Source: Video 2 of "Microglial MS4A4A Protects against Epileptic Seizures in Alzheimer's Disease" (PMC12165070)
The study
The authors examine what the membrane protein MS4A4A does in mouse microglia, the resident immune cells of the brain, in the setting of Alzheimer's disease and epilepsy. They use mouse models, patient tissue and cultured primary microglia, and test phagocytosis, metabolism and calcium signalling.

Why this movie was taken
It is part of the calcium imaging of microglia given particles in culture. The cells are primary microglia from newborn P2ry12-CreERT2;Ai95 mice, with no Ms4a4a deletion mentioned. 4-hydroxytamoxifen was added to the culture to switch on the Ai95 calcium reporter (a GCaMP6f line; green, brighter when calcium rises) in P2ry12-expressing cells. The stimulus is 6 µm polymer beads. The single panel shows green fluorescence over a grey image that looks like transmitted light; nothing in the frames is labelled. Confocal microscope. The printed clock runs from 0 to 9.925 min over 222 frames, about 2.7 s apart on average. The scale bar is probably 25 µm, as in the matching figure.

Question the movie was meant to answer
How do microglia behave around the beads, and does their calcium signal change, when and where?

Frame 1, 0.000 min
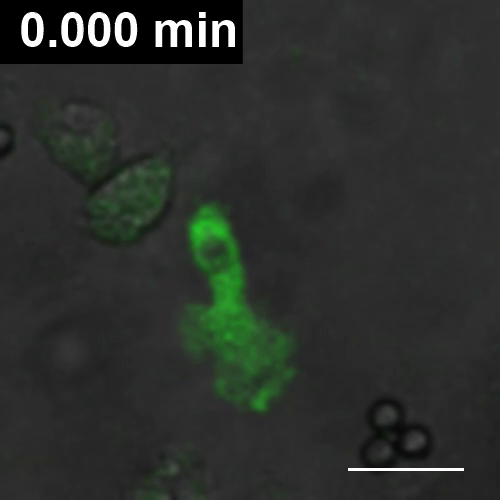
Microglia are the brain's resident phagocytes. They explore with actin-driven protrusions, and when a surface receptor engages a particle, the membrane can wrap around it and draw it in. Calcium, released from the ER or entering through the plasma membrane, can accompany contact, motility and engulfment. Its necessity varies with receptor and target: macrophage-like lines took up plain polystyrene beads without needing external calcium [PMC3994969]. GCaMP6f reports cytosolic calcium here, and the polymer beads probably offer adhesion and adsorbed serum proteins rather than a specific "eat-me" signal.

One reporter-positive microglia is polarised: a narrow body opens into a broad, ruffled lamella on the side facing a cluster of three beads, still roughly 20 µm away. No contact is visible, so whether it is heading there remains open. The signal is strongest in the narrow end and at a small spot on the lamella's edge; thicker cytoplasm could explain the first as well as higher calcium. The round dark area in the body, about 6 µm wide, is probably the nucleus, from which GCaMP6f is largely excluded; it lacks the dark outline that beads show in transmitted light. The two rounded neighbours are dim, through low calcium, poor recombination or just autofluorescence. A single frame gives no baseline, so resting calcium cannot yet be judged. Distances assume a 25 µm bar; neighbouring bead centres then lie about 8 µm apart, so if 6 µm beads are touching, true distances are about a quarter smaller.

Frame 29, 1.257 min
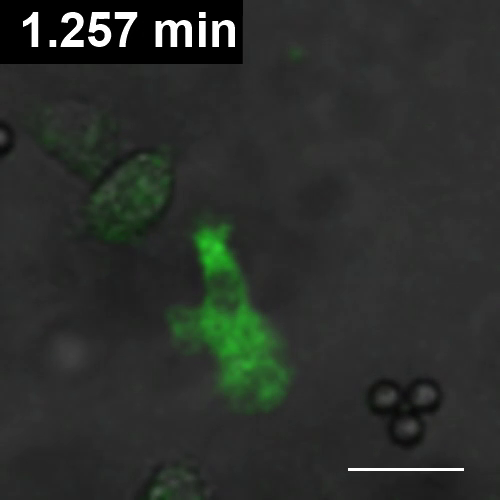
The microglia is bringing its body forward into the lamella it had already spread. The dark area moves about 8-9 µm toward the lamella fairly steadily, and the rear tip follows by roughly 4 µm, tapering into a narrow, ragged tail. The leading margin ruffles but gains almost no ground, while a side lobe turns spiky, then rounds out again. This fits actin-driven protrusion at the front with myosin II squeezing the rear, as in other amoeboid cells, though neither is labelled. The dark area stretches and widens as it travels, so it is probably the nucleus rather than a rigid bead.

No cell-wide calcium rise is evident. The edge spot fades by about 0.5 min, and a similar streak forms at the margin near 1.1 min and softens by 1.26 min, as expected of a membrane fold that comes and goes. The lamella brightens modestly as it becomes more compact, which thicker cytoplasm could explain without calcium. The bead trio turns and drifts with no visible contact, probably moved by fluid, and still lies about 17 µm away, so bead-directed chemotaxis is unproven.

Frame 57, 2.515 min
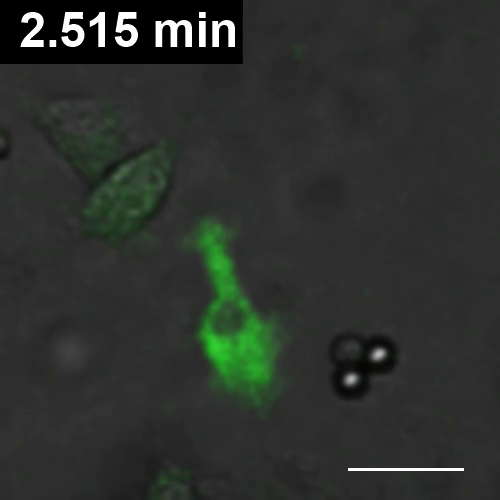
The microglia carries its cell body forward while its rear stays anchored. The dark area advances another 6 µm and turns from elongated to round as it leaves the narrow neck, further evidence for a deformable nucleus over a bead. The rear tip hardly moves, so the trailing cytoplasm is drawn into a longer, thinner tail, probably because adhesions there have not released. The side lobe is absorbed, and the thin front lamella draws in, leaving a ragged margin with no net gain.

Meanwhile the bead trio approaches, drifting about 14 µm and narrowing the gap to roughly 12 µm. The beads cover most of that distance, so this is not evidence of chemotaxis. Fluid drift is likely; a tether too thin to see is possible. The bead-facing flank becomes slightly fuzzy, perhaps with early ruffling.

GCaMP6f brightens gradually along the lamella's base and stays brighter, with a spot flaring briefly near 1.9 min. The cell's area shrinks by about 13% while its total signal hardly changes, so reporter packed into a thicker base explains the slow change better than calcium; the spot may be a fold or a local calcium event.

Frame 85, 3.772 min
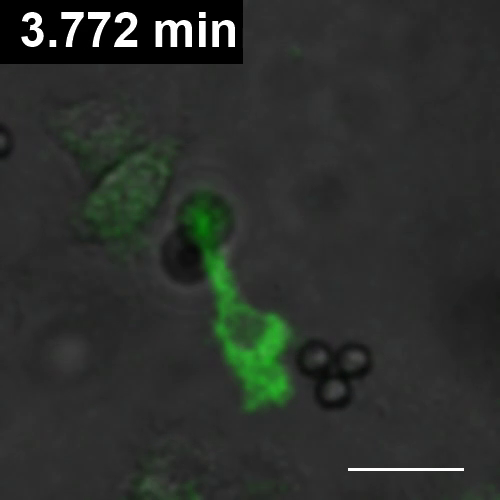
The microglia builds a protrusion toward the bead trio while its original front narrows and gains no net ground. A thin, ruffled veil spreads from the bead-facing flank by 2.7-2.9 min, then condenses into a thick, blunt lobe, as actin-rich ruffles often do when they fold back. The nucleus moves about 4 µm toward that region. The trio drifts only 2-3 µm until about 3.6 min, then the nearest bead swings about 5 µm closer within 11 s, leaving a gap of perhaps 3 µm, so contact has not been made. The veil forms first, so the cell may sense the beads, but random ruffling could do the same.

The rear now does more than hold on: its tip extends a wispy process roughly 5 µm toward the dim neighbour. A second group of beads then sweeps past and ends over this tip while the trio makes its jump, supporting fluid-driven bead movement.

GCaMP6f shows no clear cell-wide calcium rise. The deeper signal at 3.37 min and the round glow at the tail coincide with overlying beads altering the light, so neither establishes calcium or engulfment.

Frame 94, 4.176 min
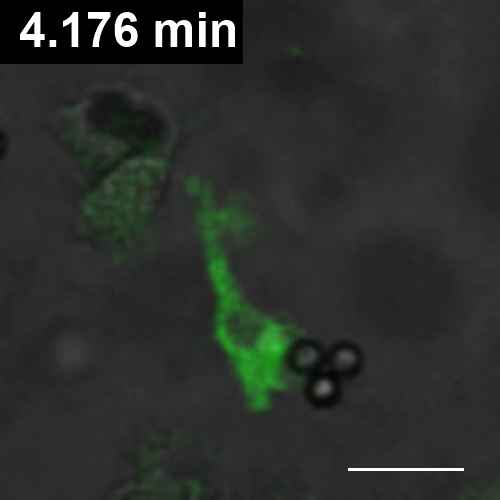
The microglia and the beads come within touching distance. The gap of about 3 µm shrinks to roughly 1 µm by 3.86 min through bead movement; the trio then slows and creeps about 1 µm further, until the nearest bead lies within about half a micrometre of the bead-facing lobe at 4.18 min. Slowing at the cell's edge could mean the beads are being held, although waning flow or settling could look the same. From about 4.0 min a thin, faint process grows from that lobe along the near side of the closest bead. This fits actin-driven probing, and a first touch is likely in this interval; no cup surrounds the bead, so engulfment is not shown. The old front meanwhile narrows to a blunt point, and the nucleus hardly moves.

GCaMP6f in the lobe varies by only about 10%, within its frame-to-frame scatter, so there is no convincing calcium response to the approach.

At the other end, the second bead group leaves by 3.95 min and drifts over the dim neighbours, so the tail had not captured it. The uncovered tail spreads a thin side veil and extends its tip a few micrometres, so the microglia is exploring at both ends. The round glow disappears with the beads, supporting an optical origin.

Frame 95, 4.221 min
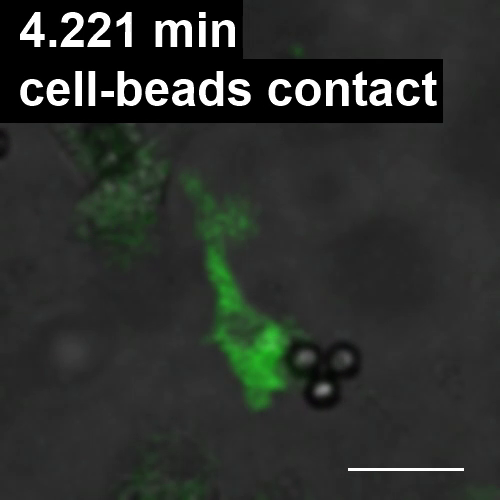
The microglia is now in contact with the beads by the authors' own label, which first appears in this frame, and GCaMP6f shows no cell-wide calcium rise at that moment. The trio stays against the bead-facing lobe, shifting by no more than about 0.5 µm. The cell's edge lies within about half a micrometre of the nearest bead's outline, which agrees with the label, although the image does not resolve the membrane itself.

The contacting lobe remains the brightest part of the cell, much as before. This could be a small local calcium signal or thick cytoplasm beside the nucleus. The faint process along the nearest bead persists without becoming a cup, so engulfment has not visibly begun.

Fine spikes on the flank opposite the beads, a blurrier nucleus and a dimmer tail tip appear together with changed contrast in the beads and neighbouring cells. A small focus shift probably explains these within 2.7 s, better than remodelling or falling calcium. This frame is a useful reference for any later response.

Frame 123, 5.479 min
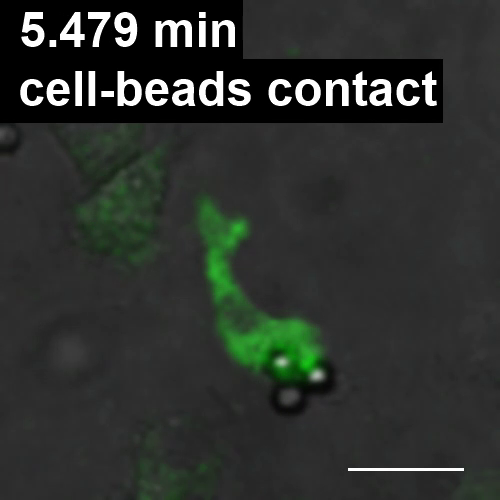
The microglia now redirects its leading region onto the beads and probably begins a phagocytic cup. Cytoplasm spreads around the nearest bead by about 4.6 min, then a broad lobe advances roughly 8 µm along the trio and reaches the second bead. The old front withdraws at the same time, fitting actin assembly recruited to adhesion sites. The trio moves about 6 µm and turns, at first about twice as fast as it had been creeping just before contact, so the cell is probably pulling the beads as well as spreading over them, although drift is not excluded. The nucleus also slides back about 3 µm toward the tail, so the nearest bead ends only about 1 µm closer to it. Reporter surrounds the nearest bead in projection, but whether it is wrapped or merely overlain is unresolved, and the third bead remains largely outside.

GCaMP6f brightens locally between the beads at 4.85-5.25 min, then beside the second bead by 5.48 min. Local calcium is possible; thick cup cytoplasm or light focused by the beads could look similar. No clear cell-wide rise appears.

The tail tip retracts about 6 µm and its veil condenses into a small knob, so exploration at the rear wanes as bead handling intensifies.

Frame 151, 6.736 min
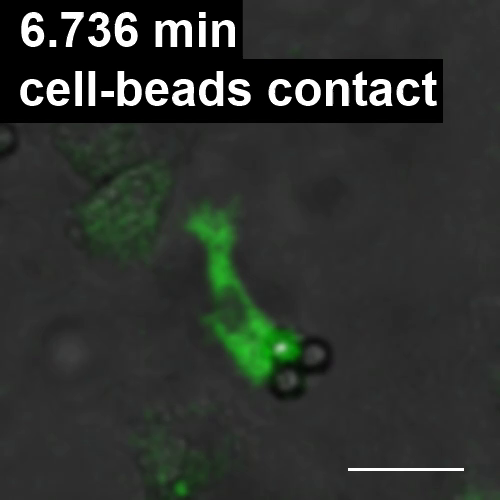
The microglia narrows its hold from two beads to the nearest one, as if sorting a target it can wrap from an aggregate it cannot. The lobe over the second bead pulls back between about 5.9 and 6.7 min, leaving that bead outside, whereas reporter still surrounds the nearest one. That bead may be engulfed or merely overlain; its links to the others could be stalling closure. The trio moves inward, slips back about 2 µm near 6.1 min, then returns, for a net shift of 3-4 µm, which suggests actomyosin pulling against slippage. The nucleus retreats about 1 µm in the same direction, so the beads end little more than 1 µm closer to it: front and beads draw back largely together. New cytoplasm advances beside the third bead.

GCaMP6f is brightest between the first two beads at 5.9-6.1 min, then fades as the lobe retracts. Local calcium, thick cup cytoplasm or bead lensing all fit; no cell-wide rise appears.

The tail absorbs its knob, then fans into a spiky veil by 6.7 min, so the waning of rear exploration I described was temporary.

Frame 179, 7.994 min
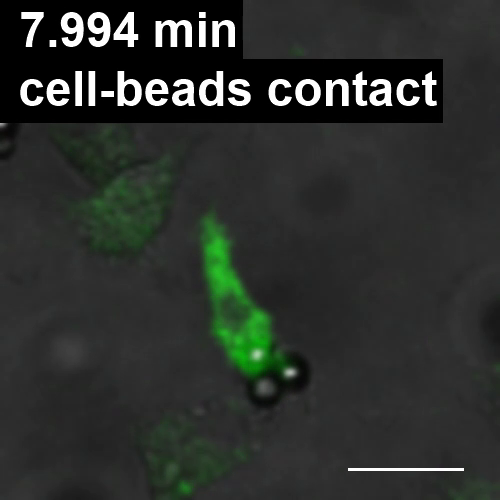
The microglia swings the nearest bead into line with its body axis and keeps it at the blunt front, with reporter all around its centre. The bead travels about 5 µm in this interval but ends only about 2 µm closer to the nucleus, most of that gain coming before 7.1 min; afterwards it moves mainly across the front. Its two partners move with it, about one bead diameter away, so the cell is probably hauling the aggregate by actomyosin pulling rather than freeing one bead. The partners' spacing shortens by about a fifth after 7.6 min, so the linked cluster probably tips out of the plane. A thin bridge of cytoplasm reaches the second bead, but both partners remain largely outside. The first bead could be in an open cup, under a sheet or enclosed; a sealed phagosome is not shown.

The rear fan sends a knobbed process close to the dim neighbour by 7.1-7.4 min, then withdraws it and tapers by 7.8 min, while the flank spikes are absorbed. The cell thus becomes compact around its bead-directed axis.

GCaMP6f looks modestly brighter in the body and tail after 7.6 min. The cell's area falls by about 12% over those seconds while its total signal does not rise, so thicker cytoplasm from this compaction explains it better than calcium; no sharp transient accompanies the inward pull.

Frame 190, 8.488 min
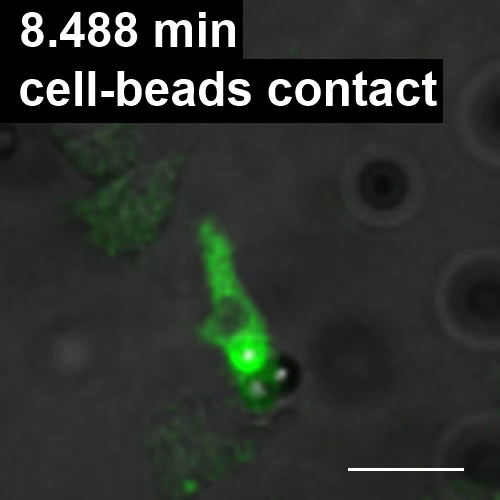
The microglia now shows its strongest candidate for a local calcium signal, confined to the bead it is holding. GCaMP6f around the nearest bead stays at its earlier level until 8.44 min, then nearly doubles within one interval, forming an intense shell at 8.49 min, while the tail and perinuclear cytoplasm do not brighten. In other phagocytes, calcium released from nearby ER stores or entering across the membrane can form hotspots at phagosomes and cups, where it helps remodel actin [PMC9813420]. A rise within about 2.7 s is too fast for gradual cytoplasmic packing, but bead lensing or a focus shift could still contribute.

Reporter signal also appears over one partner bead in the same step. Cytoplasm may have surged over it, or a thin sheet already there may have become visible as calcium rose; light scattered from the bright shell is another possibility. The third bead remains mostly outside.

The trio shifts about 2 µm toward the cell while the nucleus moves about 1 µm toward the beads, consistent with continued pulling, and the flank opposite the second bead pushes out a small lobe. The shell does not show whether the first bead is enclosed, since an open cup could give the same picture. The mild body-wide brightening noted earlier has not grown into a cell-wide response.

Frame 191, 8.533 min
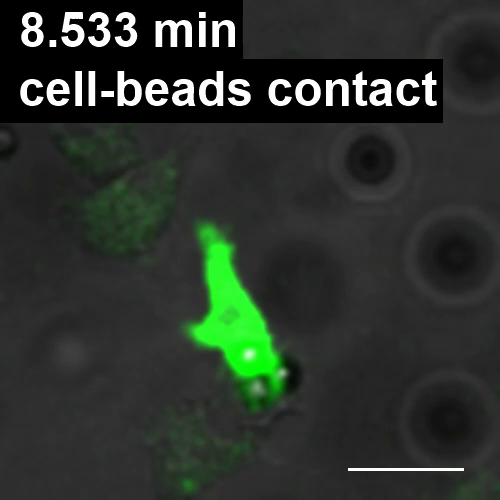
The microglia now fires a cell-wide calcium rise, the first clear one in the movie. Within one interval of about 2.7 s, GCaMP6f goes from a shell around the nearest bead to near-saturation through the body and most of the tail, while the dim neighbours do not brighten, arguing against a change in illumination. The bead has barely moved, so neither cytoplasmic packing nor lensing can explain this. The earlier shell was therefore probably true local calcium.

That order suggests a wave starting at the bead, with the still-dimmer tail tip perhaps not yet reached, or simply thinner. Covering roughly 25 µm in this time means at least 9 µm/s, which fits regenerative IP3-receptor release from the ER; calcium entry may contribute. Signal encroaches on the nucleus, from surrounding cytoplasm or some nuclear reporter.

The rise comes 4.3 min after labelled contact, so it tracks bead uptake or pulling better than first touch. The side projection appears about 3 µm longer, though brightness may merely reveal its thin edge.

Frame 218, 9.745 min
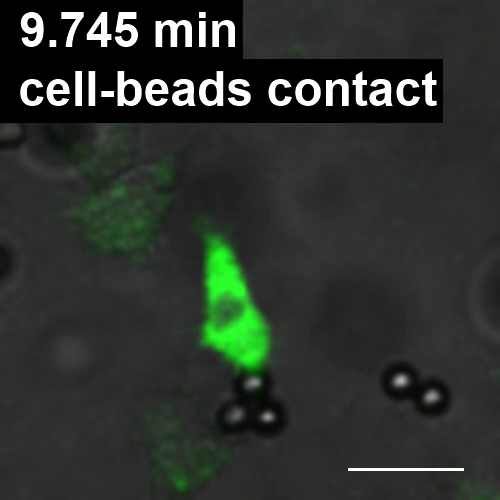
The microglia loses its cytoplasmic hold on the nearest bead while its calcium is high, so this looks like failed phagocytosis. The bead moves about 6 µm outward, mostly between 9.1 and 9.5 min, while the nucleus stays put, and it clears most of the cytoplasm by 9.34-9.52 min. It was therefore in an open cup or beneath an overlying sheet, not a sealed phagosome. It still abuts the cell's front.

GCaMP6f stays near saturation for roughly a minute, masking any oscillations. The nucleus is hidden until it begins to dim at 9.48 min, and the cytoplasm visibly falls from about 9.65 min. Such a plateau probably needs store-operated entry after ER release, which sustains calcium in microglia in other work [PMC5331284], though neither is shown.

During the plateau the sheets over the partner beads withdraw, the side projection rounds up and the tail shortens by a few micrometres, giving a smooth outline. Calcium-calmodulin activation of myosin II could drive this contraction and open the cup; drag from the linked trio may help. The bead starts outward before any visible fall, but saturation could hide an earlier decline, so whether recovery played a part is unresolved. As calcium falls, the margin roughens and a faint wisp shows at the tail, perhaps renewed protrusion.

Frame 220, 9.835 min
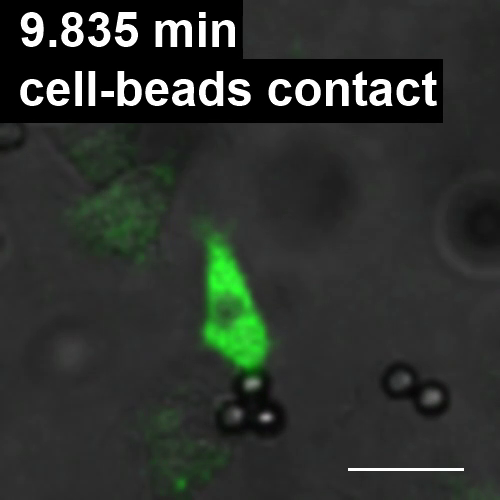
The microglia keeps clearing calcium from its cytosol, much more slowly than calcium rose. Over about 5 s GCaMP6f slips further below saturation throughout the body, showing mottled cytoplasm around a clearer nucleus, yet its displayed signal is still about one and a half times that before the rise. GCaMP6f itself usually responds within about a second, so this gradual fall probably follows calcium removal by SERCA into the ER and PMCA across the plasma membrane, perhaps with waning entry. The mottling may be organelles that exclude the reporter, previously hidden by saturation.

At the tail, the faint wisp spreads into a short two-pronged fringe. It becomes clearer while the cell dims, so brightness alone does not explain it; renewed actin protrusion as contraction relaxes is likely, though a small focus shift could contribute.

The nearest bead still abuts the blunt front, by adhesion or simply settling. No new cup forms.

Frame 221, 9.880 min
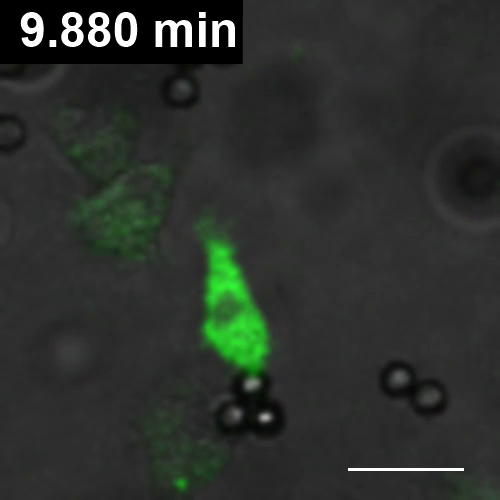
The microglia's contact with the beads ends here by the authors' own label, which disappears in this frame after about 5.6 min, though no separation is visible. The nearest bead still abuts the blunt front and the trio shifts by less than about 0.5 µm, so the label may mark lost adhesion that the image cannot resolve. Since GCaMP6f was already falling, labelled detachment did not start the recovery; the bead's earlier exit from the cytoplasm could still have contributed.

Calcium probably keeps being cleared: the cytoplasm is slightly dimmer and more mottled, and the nucleus stands out more clearly, yet the displayed signal remains roughly 1.4 times its level before the rise. The neighbours also show crisper texture, so a small focus shift may account for part of this. The two-pronged tail fringe persists, with at most 1-2 µm of growth, too little to call a new advance. No new cup forms.

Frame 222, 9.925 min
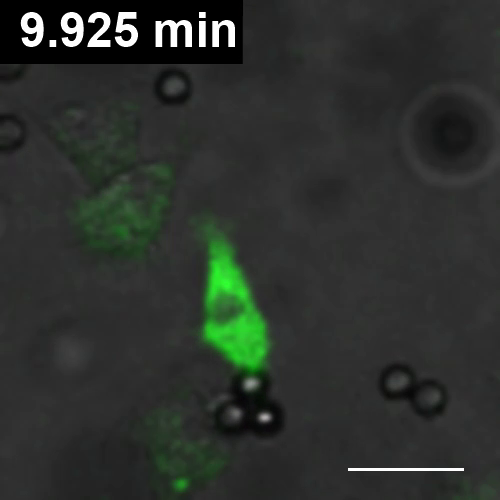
The microglia ends the recording still in calcium recovery. GCaMP6f stays well above its level before the rise and changes no more than focus or noise could explain in 2.7 s, so removal is slow and return to baseline is not shown. The cytoplasm looks smoother and the tail fringe softer, while bead and neighbour contrast also shifts, so a small focus change is likelier than retraction. It also weakens my reading of the mottling as organelles.

The nearest bead still abuts the blunt front, with no new cup. An out-of-focus bead, probably floating above the cells, drifts about 11 µm, supporting fluid motion in the dish. The trio barely moves, but neither does a bead pair away from this cell, so settling explains its stillness as well as residual adhesion.

Overall, this cell's large rise followed prolonged bead handling rather than first contact, and preceded the first bead's exit from the cytoplasm. One cell cannot show that calcium caused the release.

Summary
Microglia explore with actin-driven protrusions and pull adherent particles toward the body; GCaMP6f reports their cytosolic calcium. This cell first advanced its nucleus into an existing lamella while three linked beads drifted toward it, probably carried by fluid (0-3.9 min). A bead-facing protrusion formed, and labelled contact began at 4.22 min without a cell-wide calcium rise. The cell then redirected its front onto the beads and spread over two. It withdrew from one and drew the nearest bead about 4 µm closer to the nucleus by 8.0 min, probably by actomyosin pulling, while the nucleus itself slid a few micrometres tailward. GCaMP6f around that bead nearly doubled between 8.44 and 8.49 min, then rose through most of the cell by 8.53 min. This sequence suggests local calcium recruiting ER release, although no source was tested. During the roughly one-minute plateau the cell became smooth and compact, and the bead left its cytoplasm by about 9.5 min. Calcium was visibly falling in the nucleus from 9.48 min and in the cytoplasm from about 9.65 min, but remained raised at the end. No completed engulfment was shown. Distances assume a 25 µm bar; bead spacing suggests they could be about a quarter too large.

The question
Partly answered. The microglia redirects protrusions to the beads, partly covers them, pulls them and then loses its hold (5.48, 6.74 and 9.75 min). Its calcium clearly changes: GCaMP6f rises around the nearest bead at 8.49 min and through most of the cell at 8.53 min, about 4.3 min after labelled contact, then partly recovers, to roughly 1.4 times its earlier displayed level, by 9.93 min. Earlier bright patches remain ambiguous because cytoplasm thickness and bead optics could produce them. The movie does not show that beads caused the rise, or that calcium caused release. It follows one responding cell without a bead-free control, and saturation hides the peak, the start of the fall and any oscillations.

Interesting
1. The microglia lights up around the held bead seconds before the whole cell. A phagocytic-site calcium domain may have triggered a wider wave. I am fairly confident of the order, less of its origin, because the local stage fills a single frame and the beads bend light. Faster ratiometric imaging, with IP3-receptor or calcium-entry blockers, would test this.

2. The cell rounds and loses the bead while calcium is high or just starting to fall, then regrows a small tail fringe as it falls. Calcium may favour contraction over protrusion, or the linked beads may simply be too large to enclose. The rise clearly comes first; whether calcium was already declining at release is hidden by saturation, and cause is uncertain. Uncaging calcium, inhibiting myosin II with a non-phototoxic blebbistatin derivative, and comparing single with linked beads would separate these.

3. The flank facing the beads spreads a veil at 2.7-2.9 min, before visible contact. The microglia may sense flow, adsorbed or released factors, or touch the beads with unresolved filopodia. Confidence is low, since random ruffling fits. Protrusion direction could be scored across many cells, with membrane labelling, controlled flow and bead-free medium.

